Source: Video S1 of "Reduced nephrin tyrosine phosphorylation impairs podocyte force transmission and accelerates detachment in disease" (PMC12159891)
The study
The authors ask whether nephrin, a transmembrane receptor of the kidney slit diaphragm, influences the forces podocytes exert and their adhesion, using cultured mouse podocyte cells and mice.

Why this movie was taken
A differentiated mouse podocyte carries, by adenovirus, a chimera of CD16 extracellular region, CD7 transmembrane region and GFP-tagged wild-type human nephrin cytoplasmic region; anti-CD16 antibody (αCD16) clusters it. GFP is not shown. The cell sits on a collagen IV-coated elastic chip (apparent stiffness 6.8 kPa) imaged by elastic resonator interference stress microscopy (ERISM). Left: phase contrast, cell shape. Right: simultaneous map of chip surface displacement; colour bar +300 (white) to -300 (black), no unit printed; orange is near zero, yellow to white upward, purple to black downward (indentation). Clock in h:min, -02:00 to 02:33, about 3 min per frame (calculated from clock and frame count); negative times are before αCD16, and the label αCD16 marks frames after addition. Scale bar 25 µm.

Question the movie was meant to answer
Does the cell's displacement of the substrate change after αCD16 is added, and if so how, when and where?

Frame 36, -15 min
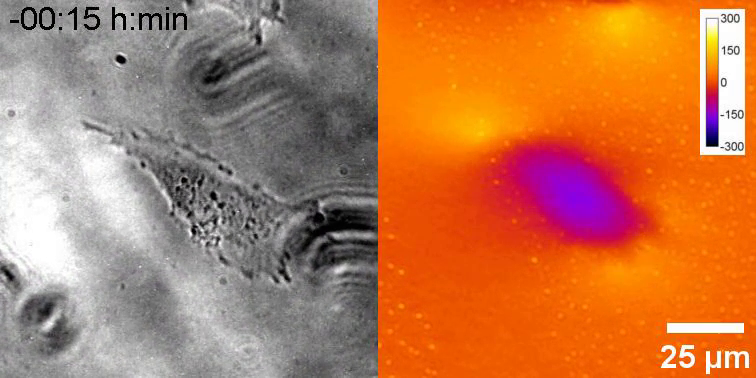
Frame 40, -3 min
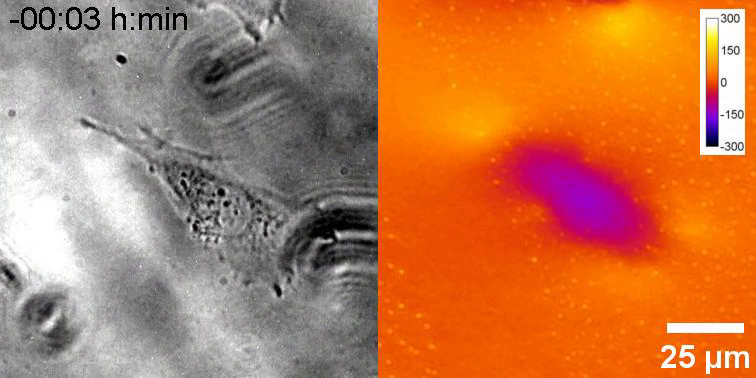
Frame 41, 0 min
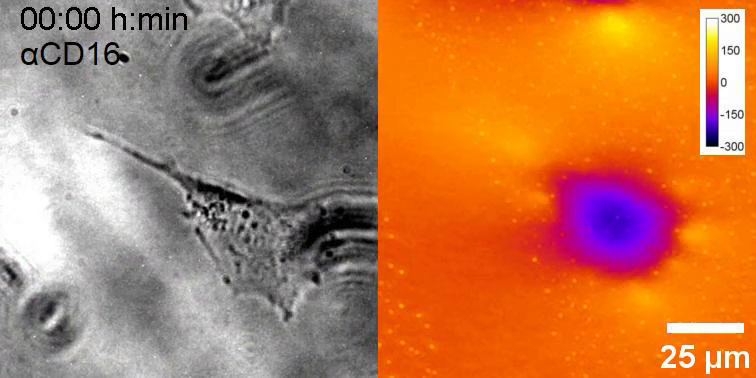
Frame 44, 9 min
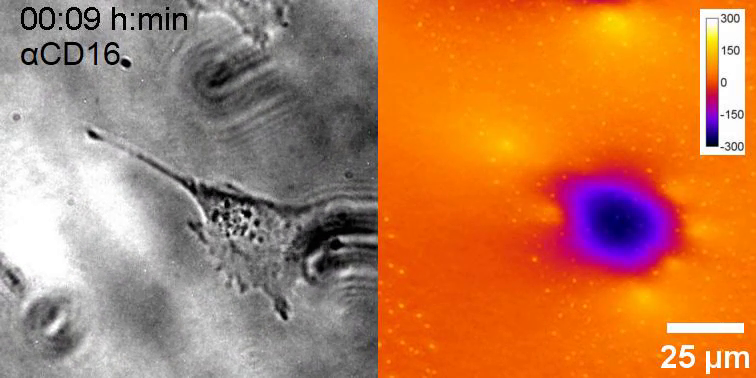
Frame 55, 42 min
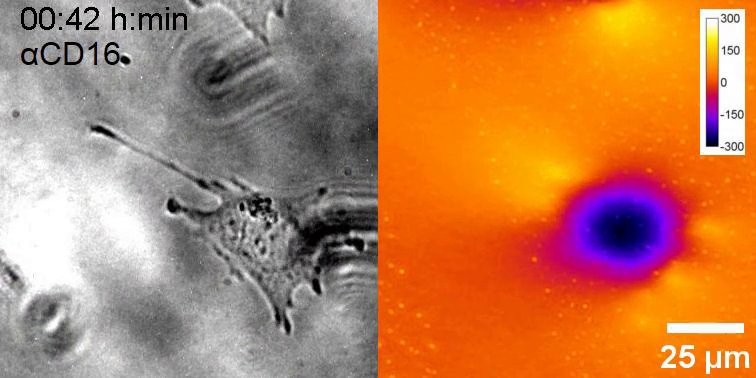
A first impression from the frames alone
Too much happens between the last pre-antibody image and 0 min for a nominal three minutes. Seen: the maps at -6 and -3 min repeat the -9 min map. Phase contrast does update, and between -3 and 0 min the podocyte turns from a broad spindle into a compact body with one long straight tail, the largest shape change in any single interval. The map changes at the same step from an elongated pit near -140 to a round one beyond -200. Inference: the clock may have been reset at 0 after an unrecorded pause for antibody addition, so the apparent immediate response could hide minutes of contraction, including a response to handling. The further deepening from about -215 to beyond -265 between 6 and 12 min is the only part of the rise that is time-resolved with antibody present.

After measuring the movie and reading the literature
Antibody "zero" frame may hide an unrecorded pause
In this one movie the cell's apparently instant jump in force at antibody addition is too large a change of shape and position for an ordinary time step, and may hide an unrecorded pause plus a disturbance from handling, so it cannot show how fast the cell responded.

The movie asks whether clustering nephrin makes a podocyte pull harder. Its most dramatic moment is the cut between -3 and 0 min, when a long, shallow dent becomes a round, deeper one. I asked whether three minutes can hold that change. The limits come first: this is one addition in one movie, with one fully visible cell; raw timestamps and handling controls are not available.

The first reader's pixels are right. The -6 and -3 min force maps are copies of the -9 min map, while the phase images are new. The real map interval is nominally nine minutes. Across it the dent's centre moves 13.1 um and its aspect ratio falls from 2.17 to 1.31; the largest pre-antibody nine-minute move is 4.2 um. Depth is not exceptional: volume rises by 58, against 55 in a later nine minutes, and the pit changes less than in the largest ordinary window.

The explanation is less certain. At its previous pace the dent would need about 31 min to travel that far. Figures 2F and 2G show only dashed lines from 0 to 0.5 h. The Figure 2C panel labelled 0.5 h is the movie's 0-9 min cell. But the other three panels fit no single offset, and Figure 2E has points straight through zero.

I also tried slow background change as a clock. The jump equals 21-57 min of ordinary change in six of six cell-free boxes. A further test went against this clock: in six of six boxes the jump does not continue the earlier drift, and it partly reverses by frame 43; one placebo step in one box reached 39 min. Frame 41 therefore carries a disturbance, plausibly from adding liquid, and elapsed time is overestimated. The second, partly visible cell also jumps at this step and partly relaxes.

My judgement is about 70% for an unrecorded pause and 50% for roughly half an hour. A disturbance at addition is likely in either case. Whether antibody, handling or spontaneous contraction rounded the dent is untested; the pit had already halved in depth without antibody.

The pooled wild-type against Y3F contrast is untouched. What this movie cannot support is a minute-scale onset of force. With antibody present, the resolved rise is from 6 to 12 min, after six flat minutes. Acquisition timestamps would settle the pause; isotype antibody or vehicle under uninterrupted perfusion would settle the cause.

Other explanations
R1. True nominal interval with a very fast antibody response (~0.12). For: clock, Fig 2E points, blot signals reported from 2 min. Against: volume flat from 0 to 6 min; gap in F/G. An antibody response does not explain the cell-free disturbance.
R2. True short interval with a handling, flow or optical disturbance as the main cause (~0.15; as a contributor, likely). For: background changes off its previous path in 6 of 6 boxes and partly recovers by frame 43; second cell jumps and relaxes (1 of 1); stage shift at 41->42; small Y3F blip at 0 in Fig 2E. Against: the map's chip dots stay fixed; most Y3F cells do not gain (15.6% exceed +20% by the text, against 64.5% of WT; Fig S1), though those averages could miss a brief response in the unplotted half hour.
R3. Registration or colour-scale artefact of the map (<0.03). Against: fixed chip dots; same colour bar; 52->53 shift control correlates at 0.98-0.99.
R4. Spontaneous contraction or tail retraction coinciding with addition (not excluded in one cell). For: tail already forming; pit went from -269 to about -140 unprompted.

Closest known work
Nearest: PMC12159891 (source, passages opened). Same experiment; its Fig 2F/G already show a 0-0.5 h gap in pooled data. What is left as new is only a quality note on Video S1: stale maps before zero, an outlying step and a background disturbance at zero, and a 0.5 h figure panel that equals movie 0-9 min. PMC12203975 (passages opened, review citing the source): restates that nephrin clustering raises force transmission; no timing gap. PMC12643016 (passages opened, ERISM method): time-lapse maps every 10-20 min; no reagent-addition gap in the passages read. PMC8964583 (search result only, not opened): microneedle shearing of fibroblasts with traction measurement; a lead for handling responses, not a test.

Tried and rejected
Background decorrelation as a clean clock: rejected after the direction test; my earlier 21-51 min estimates used boxes that may include cell ends or fringe, and a placebo step in one stricter box reaches 39 min. A uniform +30 min offset for Fig 2C: only the 0.5 h panel fits. Fig 2E as the same cell: baselines differ. Stage shift alone: rejected (52->53 control, chip dots). Unregistered frame difference: rejected. Exact frames for the other Fig 2C maps: not possible at figure resolution. Fig 2C's 50 um bar looks about twofold off against the movie's 25 um bar (by eye), not pursued.

